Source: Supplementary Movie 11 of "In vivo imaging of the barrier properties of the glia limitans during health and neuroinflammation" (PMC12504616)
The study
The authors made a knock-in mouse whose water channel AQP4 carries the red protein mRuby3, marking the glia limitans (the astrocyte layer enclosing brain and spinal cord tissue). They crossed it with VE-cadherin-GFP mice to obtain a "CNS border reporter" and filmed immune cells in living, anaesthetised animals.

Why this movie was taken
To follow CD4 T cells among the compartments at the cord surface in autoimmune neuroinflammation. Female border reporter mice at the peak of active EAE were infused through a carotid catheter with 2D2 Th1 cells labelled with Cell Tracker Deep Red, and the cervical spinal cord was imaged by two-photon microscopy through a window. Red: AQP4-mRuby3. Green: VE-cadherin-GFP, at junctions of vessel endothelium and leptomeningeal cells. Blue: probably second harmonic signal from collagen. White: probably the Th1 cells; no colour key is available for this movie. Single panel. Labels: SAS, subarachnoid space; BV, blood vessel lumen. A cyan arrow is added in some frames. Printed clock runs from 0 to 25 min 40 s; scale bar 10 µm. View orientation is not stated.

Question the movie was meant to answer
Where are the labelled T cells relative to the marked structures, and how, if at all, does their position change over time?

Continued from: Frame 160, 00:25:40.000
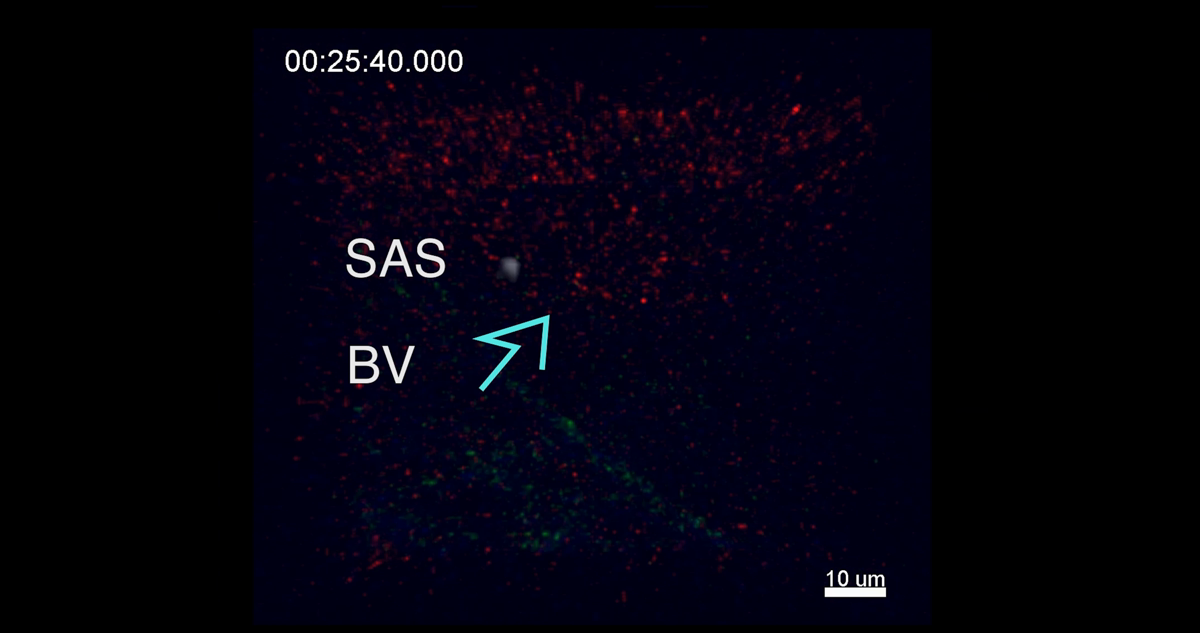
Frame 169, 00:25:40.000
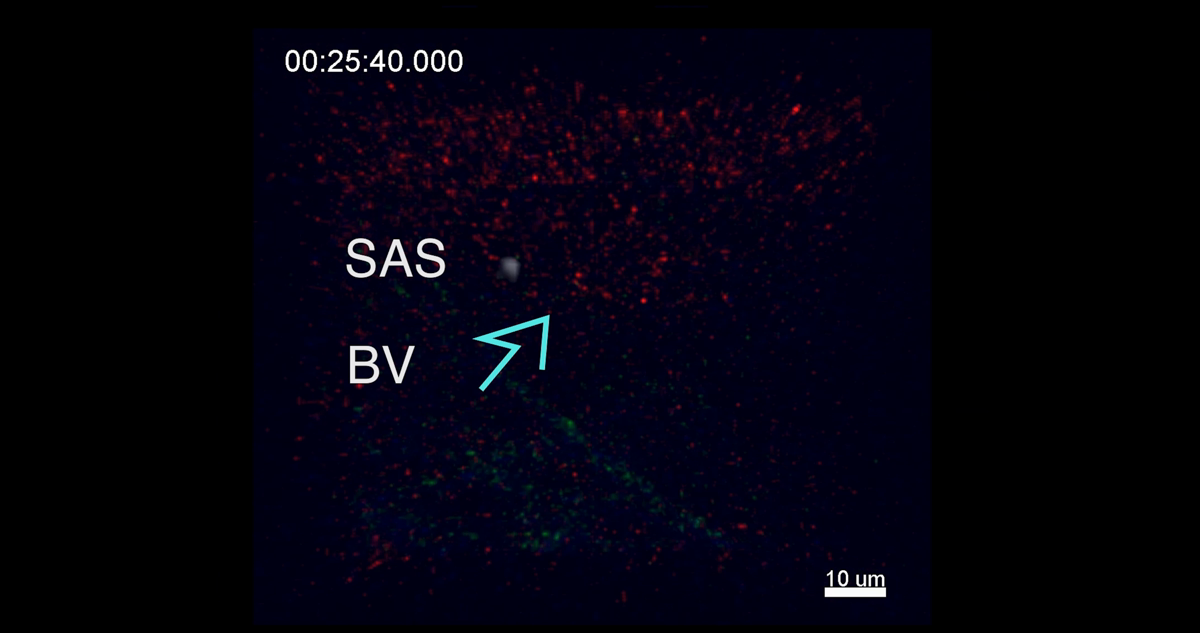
No biological time has passed: the clock still reads 25 min 40 s, and the dim probable Th1 signal in the SAS, the VE-cadherin junctions and the AQP4-rich astrocyte border are all unchanged. The signal's stillness therefore cannot show whether a cell has settled there, is crawling or is drifting in cerebrospinal fluid. The authors' arrow still ends about 10 µm from it, so it does not help identify the signal as the cell that left the vessel wall.

Since this is the last recorded time, the cell's fate stays open. The best-supported sequence is crawling along the vessel, probable crossing of its SAS-facing wall in about 5 minutes (2 to 7 at this sampling), and a short stay against the outer surface. In other EAE studies, T cells need a further step, often after reactivation by antigen-presenting cells, to pass the glia limitans. No such passage is seen here.

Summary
Endothelial cells joined by VE-cadherin separate the blood from the SAS, and AQP4-rich astrocyte endfeet separate the SAS from cord tissue. The EAE T cell must pass each barrier in turn.

A probable Th1 cell, named in the movie's title as a 2D2 Th1 cell leaving a pial vessel, appeared at the vessel's far end at 7:00. It crawled between the VE-cadherin lines at roughly 4.5 to 6.5 µm/min until 11:40, shifting toward the SAS-facing wall. By 14:00 it had slowed to about 2 µm/min and turned a thin process onto that wall. At 16:20 its narrowed body spanned the wall, and by 18:40 it was compact on the SAS side. Crossing probably took about 5 minutes (2 to 7 at this sampling), probably by an actin-driven front and rear contraction, which are not labelled here. The cell moved along the outer wall by 21:00 and had rounded and paused by 23:20. At 25:40 a dim body lay in the SAS about 13 µm away, onward in the cell's earlier direction, which fits the same cell but does not prove it.

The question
The movie answers partly. One probable T cell moved from the lumen side (9:20, 11:40), through the SAS-facing wall (14:00, 16:20), to the vessel's outer side (18:40 to 23:20), and perhaps into the SAS (25:40). The sequence strongly suggests extravasation, as the authors label it. The frames alone are not proof: the view appears to look along the depth axis, so layers overlap, with no orthogonal section; samples were 140 s apart; VE-cadherin is patchy; and no dye marks the lumen. Because the pia covers vessels in the SAS and also carries VE-cadherin [PMC10511632], a cell just outside the endothelium could still lie under a pial sheath rather than in open fluid. The final link is weakest, since the border signals faded from 21:00 and nearly vanished at 25:40. No cell was seen passing from the SAS through the AQP4-rich border. One cell over 26 minutes cannot show how often either step occurs.

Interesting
1. The cell slowed and turned its process before crossing, after moving toward the SAS-facing wall. It may have found a permissive site, guided by adhesion molecules or chemokines. I am moderately sure of the slowing and unsure of the cause. Test: map ICAM-1, VCAM-1 and exit sites across many cells, with integrin blockade.

2. VE-cadherin-GFP showed no obvious lasting gap after exit: the line beside the crossing site was about as bright at 18:40 as at 14:00. Junctions may have resealed, or the cell may have gone through an endothelial cell. Confidence is low because the signal is patchy. Test: faster, finer imaging with an endothelial membrane label.

3. Several small signals are probably resident objects rather than arriving T cells. The body at the AQP4 border's outer corner was present at 0:00, 2:20, 7:00 and 9:20 in nearly the same place and missing at 4:40, so it was probably stationary and slipping out of the imaged volume. Two SAS specks also kept returning within about 3 µm of the same places up to 16:20. Overlap with AQP4-mRuby3 signal could mean autofluorescent phagocytes or T cells held near endfeet. I am fairly sure of the positions and unsure of the identity. Test: a macrophage reporter, spectral imaging and a deeper volume.

